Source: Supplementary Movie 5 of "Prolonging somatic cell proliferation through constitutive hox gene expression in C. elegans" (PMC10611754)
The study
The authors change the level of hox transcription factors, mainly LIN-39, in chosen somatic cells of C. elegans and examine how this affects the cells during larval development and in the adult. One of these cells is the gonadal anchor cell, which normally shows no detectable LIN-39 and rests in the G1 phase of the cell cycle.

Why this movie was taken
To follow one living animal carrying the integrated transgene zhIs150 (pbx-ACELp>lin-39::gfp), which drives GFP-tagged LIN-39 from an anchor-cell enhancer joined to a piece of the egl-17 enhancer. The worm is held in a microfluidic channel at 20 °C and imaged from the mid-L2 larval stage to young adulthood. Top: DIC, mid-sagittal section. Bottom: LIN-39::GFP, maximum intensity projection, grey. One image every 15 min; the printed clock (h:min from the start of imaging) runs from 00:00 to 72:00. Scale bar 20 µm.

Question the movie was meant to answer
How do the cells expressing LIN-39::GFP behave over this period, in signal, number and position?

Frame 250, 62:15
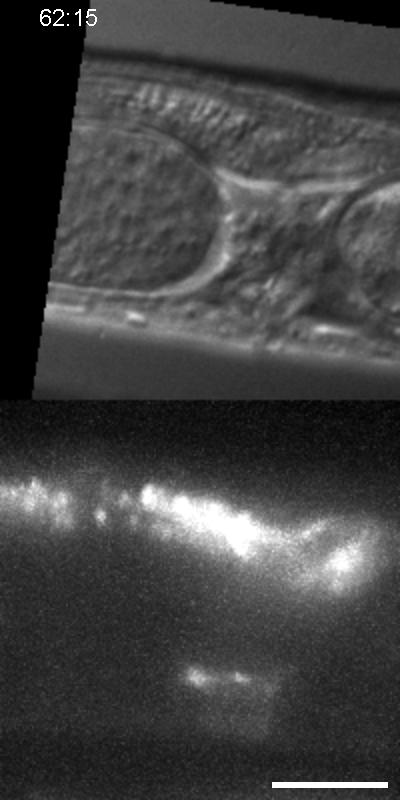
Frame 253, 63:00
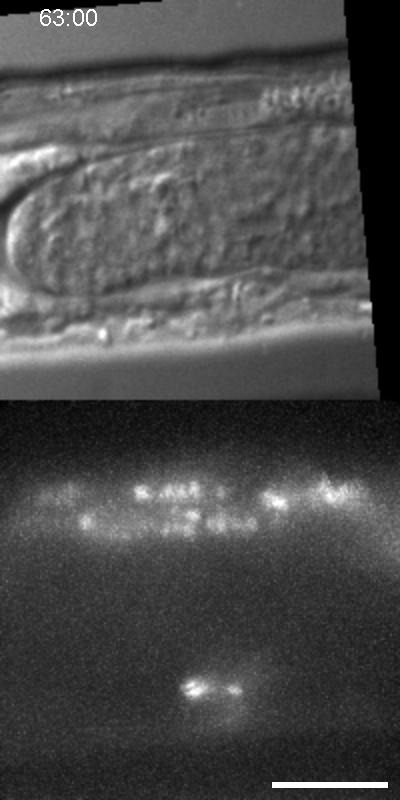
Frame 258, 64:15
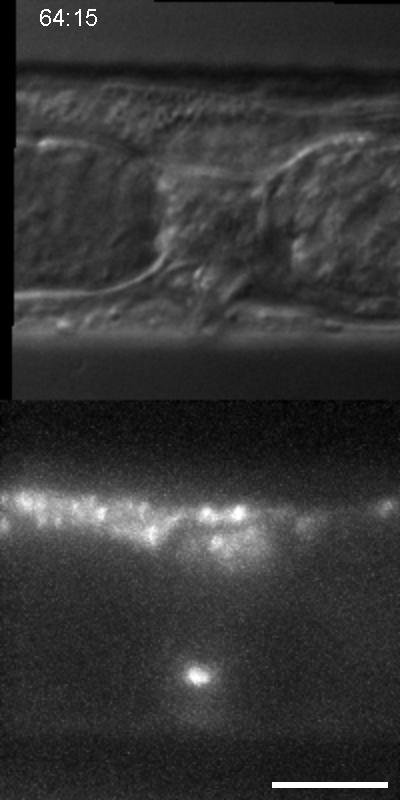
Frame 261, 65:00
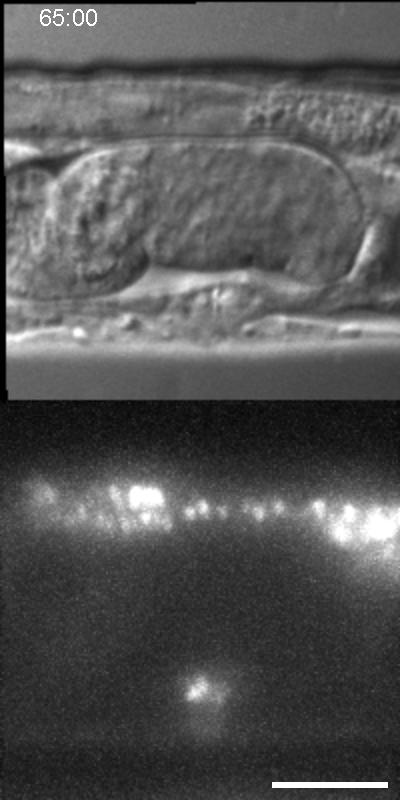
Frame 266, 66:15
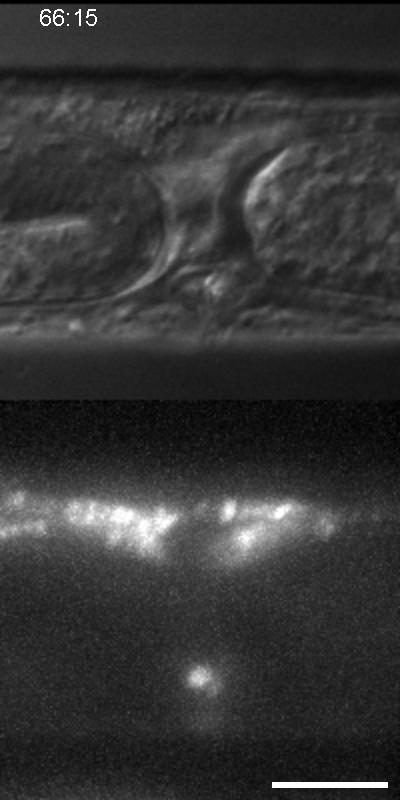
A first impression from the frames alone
A single LIN-39::GFP nucleus becomes two, then often three, separable foci in the young adult. Frames: one compact nucleus-like signal persists for about 60 h. A second focus then appears at 61:45-62:15, nearly as bright and 6-8 µm away, and three foci recur from 65:30 (e.g. 65:45, 67:45, 70:15). Established: the AC is a terminally differentiated G1 cell that does not normally divide. Inference: with LIN-39 forced on, the arrest may have broken very late, in an adult egg-bearing animal. No mitotic figure is seen, so the count of nuclei is not proven.

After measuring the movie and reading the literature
Late splitting of an anchor-cell signal, already reported
In one young adult worm forced to make LIN-39 in its anchor cell, one glowing nucleus-like spot becomes two and sometimes three; the authors already report the one-to-two step as a single adult cell division, but no mitosis is visible in this movie and a third spot is probably vulval signal.

The anchor cell normally stops in G1 and fuses into the uterine seam syncytium in early L4. In this single animal, forced to express LIN-39::GFP, one bright spot stays at the vulval apex until embryos fill the uterus. The first reader saw it become two and then three spots and suggested that arrest broke very late.

The observation holds in 1 of 1 animal. A second focus is called at 62:00, about 6.5 µm away, and nears the first in brightness within about 45 min; three foci recur from 65:30. Total signal is about level. The foci repeatedly collapse and reopen, and compact frames have darker DIC, so posture or focus affects the count.

The mechanism is untested: no DNA, membrane or fusion marker, no z-slices. In the other movies, all 3 recognised division rounds show LIN-39::GFP spilling out before re-forming: Movie S4 f28 and f96, one frame each, and adult Movie S6 f106-108. By eye Movie S5 shows no such frame in f236-254. But an automatic version of this test failed to discriminate: S5 f250 dips almost as much as S4 f96, and S4 f28 was missed. A quick mitosis between 15 min frames also remains possible. Geometry is a live rival too: in S4, two known nuclei look like one blob for about 4 h and then reopen, and the S5 blob is clipped before f245. I put non-mitotic redistribution at 40%, one division at 35%, geometry at 25%.

The third spot sits on a vertical vulval stripe visible before any split. The transgene lights vulval nuclei in S4, and a control NLS::GFP adult in Fig 5C also has two faint extra spots. Vulval origin is therefore likelier than a third daughter, but no marker shows it.

The source paper already says the cell "divided once during adulthood", citing this movie, and Fig 5A arrows one then two nuclei. MCM-4 in adults and divisions in 3 of 7 aff-1 adults support its broader claim independently. The main finding is not new. What remains is small: an unmentioned third focus and no visible dispersal in this one animal, which makes Movie S5 weaker evidence than S6, and does not touch the general conclusion.

Deciding test: single z-slices of 61:00-63:00, then histone plus AC-membrane markers every 2-5 min with a utse fusion marker.

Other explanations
(1) One real adult AC division, the authors' reading, about 35%. For: two similar foci, conserved signal; MCM-4::mCherry in about 30% of 43 one-day zhIs150 adults and 0 of 42 controls (Fig 5C'); 3 of 7 aff-1 adults divided; f250 dimming. Against: no diffuse frame by eye, gradual unequal growth. (2) Geometry: an older pair unmasked or one nucleus stretched by embryos, about 25%, raised after the recheck. For: S4 about f72-88 shows two nuclei passing as one blob for about 4 h then reopening; S5 is clipped and elongated in late L4/adult; splitting is reversible; embryos press on the vulva from about f246. Against: width stays near 2.1 µm and no pair is obvious before f249 in bright-DIC frames; no earlier dispersal seen in f11-249. (3) Two successive divisions giving three nuclei, about 10%, inside rival 1: the third lies on the older stripe. (4) Noise or smear as the general cause: rejected; explains f285 only.

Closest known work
PMC10611754 (passages and Fig 5, S5 opened; source, nearest): same animal, same one-to-two event, called one adult AC division; left over here: the unmentioned third focus and no visible dispersal in this one animal. PMC7117773 (passages opened): EGL-43 loss breaks AC G1 arrest in larvae. PMC9751802 (passages opened): EGL-43 degradation gives multiple ACs in L3 with a CDK sensor; larval only. PMC10328527 (passages opened): AC normally fuses with eight pi progeny into the nine-nucleus utse in early L4 and a cytoplasmic marker diffuses on fusion; basis of the sharing rival. PMC11708767, PMC10691804: abstracts only, not opened further.

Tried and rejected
Noise/motion as sole cause. Automatic dispersal index (peak dip, compactness): not discriminating, abandoned as proof. Half-max area: weak for S4 f28 because of saturation. Focus size: FWHM 2.5-3.4 µm isolated against 3.6 µm for the L2 nucleus, uninformative; f264 values of about 5 µm are merged foci. My first report used the Fig 5C control as one clean nucleus against sharing; on zooming it has two fainter extra spots, so that argument is withdrawn. Searches found no other adult AC division, limited to titles and abstracts.

